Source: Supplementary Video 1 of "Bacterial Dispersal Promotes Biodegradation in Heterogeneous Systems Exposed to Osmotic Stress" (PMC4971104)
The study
The authors place the benzoate-degrading soil bacterium Pseudomonas putida KT2440 in small model ecosystems that differ in which spatial processes are possible (substrate diffusion, the bacteria's own dispersal, dispersal along glass fibre networks). They measure growth and benzoate breakdown at several salt-adjusted osmotic potentials.

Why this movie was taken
It shows the flagellated wild type in the scenario with 0.3% agar and no fibre network, without added salt (0 MPa). A companion movie shows a non-flagellated isogenic mutant in the same setting. In the microcosms, 0.2 µl of dense suspension was injected into the agar at the centre of a 24-well plate well containing minimal medium with benzoate. Single greyscale panel; the imaging mode and any marker used are not stated. 49 images at 30 min intervals, about 24 h. No scale or clock is given. The file has more frames than images, and its last usable frame is much darker; the reason is not stated. The match to Video 1 rests on the file name and order.

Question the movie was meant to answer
How does the area occupied by the bacterial population change over time, if at all?

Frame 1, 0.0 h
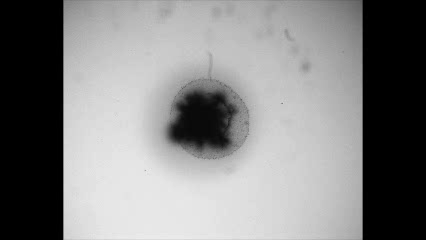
Pseudomonas putida KT2440 is a rod-shaped soil bacterium that swims with a tuft of polar flagella and can live on benzoate, which it oxidises through catechol and the β-ketoadipate pathway to feed respiration and growth. In other work, 0.3% agar leaves water-filled pores wide enough for flagellated cells to swim through. A dense population should deplete benzoate and oxygen locally while more diffuses in, and cells that sense the resulting gradients can move outward. With no added salt and no fibres, the movie tests whether the population stays where it was injected or spreads through the gel by its own motility; the non-flagellated mutant is the comparison for growth and passive spread.

At the start, the bacteria are concentrated at the injection site. The opaque, lobed mass is probably the dense suspension lodged in the irregular cavity made in the agar, assuming transmitted light darkened by cells. The paler, speckled disc with a sharp edge is probably suspension spread along a surface or interface, though a bubble or liquid pocket is possible. A faint halo surrounds them, either out-of-focus material, scattered light or cells already outside the cavity. Beyond it the gel shows no dense population, and one frame cannot reveal whether cells are swimming.

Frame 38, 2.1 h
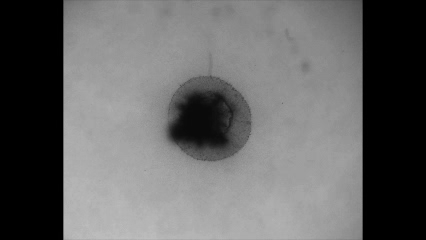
The population is spreading through the gel, very probably by flagellar swimming. The faint halo around the inoculum widens on all sides from the first images, its diffuse outer edge nears the limits of the view by about 1.4 h, and by 2.1 h the surrounding gel is almost evenly darker. This favours dispersing cells over scattered light or defocus as the halo's source. A lighting drift could add to the general dimming but would not produce an expanding edge. Growth could add only limited biomass in two hours, so the spread is probably mostly redistribution. Run-and-turn swimming alone could drive it; chemotaxis along gradients made by benzoate or oxygen consumption may help, but neither is visible.

The opaque core mostly stays put, thinning slightly along one side, perhaps as cells leave; elsewhere it is too dense to reveal losses. The speckled disc darkens and enlarges slightly, so cells may be accumulating there, though a swelling bubble remains possible.

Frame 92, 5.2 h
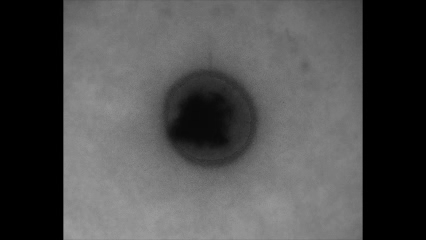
A second, denser expansion is now under way: bacteria are crowding into the disc and pushing out past its boundary. The disc darkens steadily from 2.1 h while its edge barely moves until about 3.6–4.1 h. A dark, fairly even band then emerges around the whole margin, and by 5.2 h the original outline persists as a faint line inside it. This argues against the swelling bubble I suggested earlier, since the old boundary stays put while material crosses it.

The band advances far more slowly than the early, sparse halo, at about a quarter of its speed, so it is probably a dense population that both divides and moves. Division alone can add only so much: in shaken culture this strain doubles on benzoate in about 2.6 h (PMC5486835), so three hours allow roughly one division. Cells at the rim meet fresher benzoate and oxygen, so faster growth there, chemotaxis up self-made gradients, or both could make the band; colony-like spreading along an interface is also possible. The surrounding gel darkens too, most strongly near the rim, consistent with more cells outside, though lighting drift may contribute. The opaque core keeps its shape.

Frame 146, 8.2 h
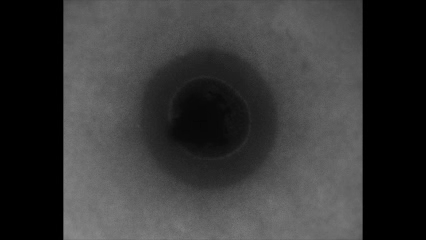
The dense population keeps expanding and its front is gradually speeding up: each half-hour advance is nearly twice as large by 8.2 h as it was just after 5.2 h. The occupied disc roughly doubles in area, while the original boundary stays fixed inside it. The front stays nearly circular, so cells find similar conditions for moving and growing in every direction.

Speeding up fits dividing cells that feed a motile front, which swimming alone would not sustain at this density. The band shows no darker crest at its rim, so there is no visible sign of a chemotactic ring, although chemotaxis may still contribute. Surface spreading also remains possible.

Behind the front, biomass keeps building: the original disc goes from about as dark as the band to clearly darker than it, a divergence that uniform dimming cannot explain. The core hardly changes shape, but is becoming hard to distinguish. Broad shading ahead of the rim probably marks sparser swimmers there, though dimming may contribute.

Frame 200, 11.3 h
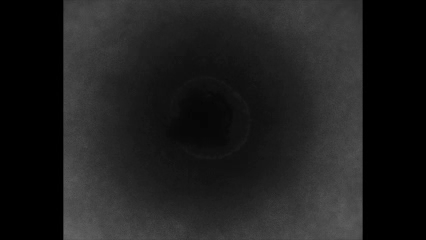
The dense population keeps expanding, still at a slowly rising pace: the area it occupies grows roughly 2.5-fold by 11.3 h, and the latest half-hourly advances are the largest, though the blurring rim makes them approximate. The sharp rim gives way to a broad gradient from about 9.7 h, so density now falls off gradually outward. This suits swimmers running ahead of the densest growth and weakens the case for compact, colony-like surface spreading; a population thickening through the gel's depth, partly out of focus, could also soften the edge.

Behind the front, the band darkens until it matches the original disc, probably because bacteria there keep dividing on benzoate while others move outward. The disc itself darkens little after about 9 h, and the core stands out again beside it, perhaps because growth has slowed where benzoate or oxygen is depleted, or because cells have left. The image is nearly black here, so density differences are compressed. No ring-like crest appears, so chemotaxis remains possible but unshown.

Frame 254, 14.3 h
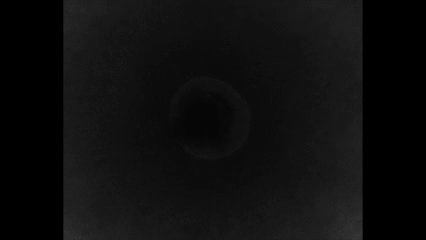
Bacteria now darken nearly the whole view, but far from evenly. The diffuse outer gradient of the dense population reaches the nearer margins by about 12.8–13.3 h. At 14.3 h density still falls off smoothly from the original disc to the corners, where the gel passes nearly three times as much light as gel beside the disc. From here the occupied area can be given only as a minimum. The denser inner zone can be followed a little longer, and until about 12.8 h it advances about as fast as it did around 11 h.

Biomass is probably still building by division on benzoate in the newly colonised gel, fed by cells swimming outward. The gel outside the original disc darkens past the disc, while the disc holds roughly steady and now stands out as a paler ring around the core. Uniform dimming would not produce that reversal, though it may add to the overall darkening. Growth inside the disc may have stalled for lack of benzoate or oxygen, or the disc may be a shallower pocket holding fewer cells along the light path. The core's outer lobe fades because its surroundings now nearly match it, so it need not have dispersed.

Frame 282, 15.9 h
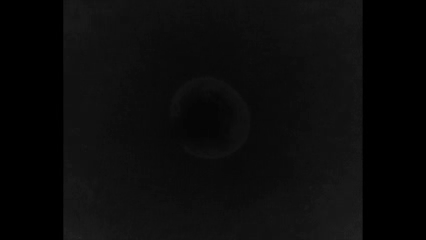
The population is evening out across the visible gel, as bacteria at its outer edge begin to catch up in density with those nearer the centre. The corners, the palest places at 14.3 h, lose about a third of their remaining brightness by 15.9 h, while gel beside the original disc darkens by only about a tenth. A clear outward gradient nevertheless remains: the corners are still about twice as bright as the gel around the disc. The pale ring of the original disc barely changes meanwhile, so a general loss of light is unlikely to explain the darkening, although the near-black image would hide small gains in the centre.

Continued swimming into the periphery and division on the benzoate remaining there could both contribute; the frames cannot separate them. Density near the centre may be levelling off as benzoate or oxygen runs short, but the small change there could equally reflect saturated contrast. The core and the ring around it keep their outlines, so there is no sign of the core breaking up. The occupied area now extends at least to the limits of the view, and any further expansion would go unseen.

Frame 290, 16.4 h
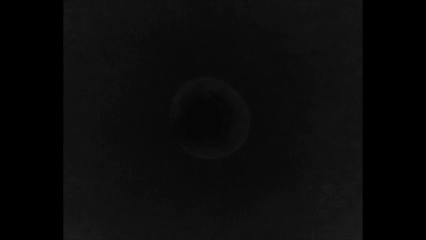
The population is still thickening toward its periphery over this half hour. The corners darken by about an eighth and the gel midway out by about a twentieth, whereas gel beside the original disc changes by only a few per cent. This continues the trend seen up to 15.9 h at a slightly slower pace, so neither growth nor spread has stopped. A broad density gradient persists, with the gel around the disc darkest and the margins and corners paler.

The remaining gradient fits a periphery colonised later, where cells have had less time to divide and probably still have more benzoate and oxygen than those near the centre. Division there and swimmers arriving from the denser gel would both narrow the gap, and the frames do not separate them. The core and the paler, incomplete ring around it keep their outlines, so the dense inoculum shows no sign of dispersing. The brightness steps are only one to three grey levels, so the rates are approximate.

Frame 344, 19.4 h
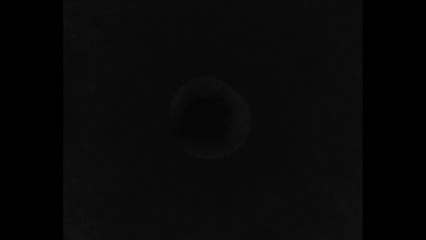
The population is still filling in at its periphery. The gel between disc and margins darkens inward-to-outward, most quickly up to about 17.9 h and more slowly thereafter. By 19.4 h a broad, nearly uniform zone around the original disc has widened and only a faint gradient remains. The pale ring dims by at most about a tenth, and on one side hardly at all, while the margins and corners lose about a third of their brightness; this argues against a simple loss of light.

Gel beside the disc barely darkens while more distant gel converges on its level, as expected if local density is capped. Cells there have probably used most of their benzoate or are short of oxygen, while later-colonised gel still supports division and receives swimmers. The core remains darker, so the plateau is not the recording's black limit, though coarse grey levels could hide slow growth. The core's slight apparent enlargement, mostly one step at 17.4 h, is probably compression rather than cell movement.

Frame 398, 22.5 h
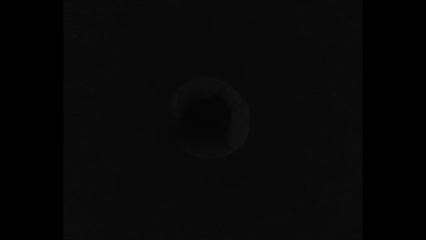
The population is approaching a uniform density across the visible gel, as bacteria in the last-colonised margins keep catching up. The pale margins and corners darken progressively, image by image and ever more slowly, and by 22.5 h only slight residues remain at the edges. The texture smooths abruptly at 20.4 h, which is probably recompression, but most of the shrinkage of the pale areas falls outside that step. The ring changes little over the same hours, so a general loss of light is unlikely. Division on remaining benzoate, continued swimming into the periphery, or both could do this.

Gel beside the original disc also becomes marginally darker, in patches that appear from 19.9 h and slowly widen. If real, this means density there was still creeping up, so my 19.4 h reading of a local cap was too firm; growth had slowed rather than stopped, perhaps limited by oxygen or benzoate arriving by diffusion. The change is only about one grey level, however. The core and ring keep their outlines. The ring pales on one side at 22.5 h, after dimming slightly, in a single step that the core's texture shares, so it is too small and sudden to read as cell loss.

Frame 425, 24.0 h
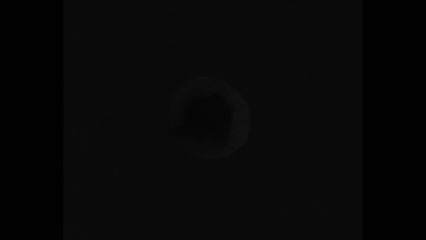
The population has nearly reached a plateau: bacteria occupy the whole visible gel, with only tiny further gains in density. The slightly darker gel around the original disc keeps widening in patches, slowly both before and after 23.8 h, which fits residual division as cells use up the remaining benzoate or oxygen. It amounts to about one grey level. The ring shows no consistent dimming meanwhile, so a loss of light is not needed to explain it, though it cannot be excluded at this depth of darkness.

The last pale residues at the margins mostly vanish in one step at 23.8 h, when the core and ring change texture too. That is probably recompression, not a burst of growth. The core and ring keep their outlines, and the ring's paling at 22.5 h has not developed into visible cell loss.

Over the day, the occupied area grew from the injection site to at least the whole view by about 14 h, then the population mainly thickened and evened out. Flagellar swimming coupled to growth is the likely cause. In the companion movie the non-flagellated mutant thickens inside its injection pocket for 24 h, enlarging that pocket only about 1.4-fold in area, and leaves the gel around it clear.

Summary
*Pseudomonas putida* oxidises benzoate to fuel growth and flagellar swimming. Division supplies cells, swimming carries them into fresh gel, and diffusion brings benzoate and oxygen toward depleted places. The movie fits this coupling but resolves neither individual cells nor nutrients.

At 0 h the bacteria form an opaque core beside a speckled disc with a faint halo. By 2.1 h the halo has spread across most of the view, probably as sparse swimmers. The disc then darkens, and from about 3.6–4.1 h a dense population emerges past its margin. This front stays nearly circular and speeds up through 8.2 and 11.3 h, its sharp rim softening from about 9.7 h. Bacteria darken nearly the whole view by 14.3 h, with density still falling off from the centre to the corners. The periphery then catches up without a pause, at an ever slower pace, and by 24 h change has almost stopped, probably because benzoate or oxygen is limiting. The core persists, so not all of the inoculum visibly dispersed.

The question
The area occupied by the population increases in all directions, from the injection site to at least the whole view. Dense growth stays within the original disc until about 3.6 h. It covers roughly three times the disc's area by 8.2 h, expands a further 2.5-fold or so by 11.3 h, and nearly fills the view by 14.3 h. Sparse cells probably spread much sooner, by 2.1 h.

The movie answers clearly that the area grows, best in the frames from 0 to 11.3 h. It answers only partly how far, because the front leaves the view, there is no scale, and near-black frames compress later changes. It cannot alone prove that flagella are responsible. The companion movie supports that: the non-flagellated mutant shows no halo, thickens within its injection pocket, enlarges that pocket only about 1.4-fold in area over 24 h, and leaves the surrounding gel clear.

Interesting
First, spread seems to have two stages: a faint halo that crosses most of the view by 2.1 h, then a dense front from about 4 h that at first moves about a quarter as fast. The mutant has neither. Early swimmers may seed gel that later thickens by growth. I am fairly sure of the stages, less of the seeding. Tracking fluorescent cells and sampling gel ahead of the front would test it.

Second, the front accelerates without a visible ring-like crest. Growth-fed swimming could suffice, or the darkness may hide a chemotactic band; this strain has a chemoreceptor that binds benzoate (PMC5449446). In models of crowded gels, a dense inoculum spreads slowly at first because cells obstruct one another, then faster (PMC9119553), which could also apply here. Acceleration to 11.3 h is fairly secure; its cause is not. Comparing a motile, non-chemotactic mutant while mapping oxygen and benzoate would separate these.

Third, the disc is darker than the surrounding band at 8.2 h but paler than the surrounding gel by 14.3 h. Growth there may stall from depletion, or the disc may be a shallow pocket or bubble with fewer cells along the light path. The reversal is secure, its explanation a guess. Confocal depth imaging, viability staining and an oxygen sensor would distinguish them.

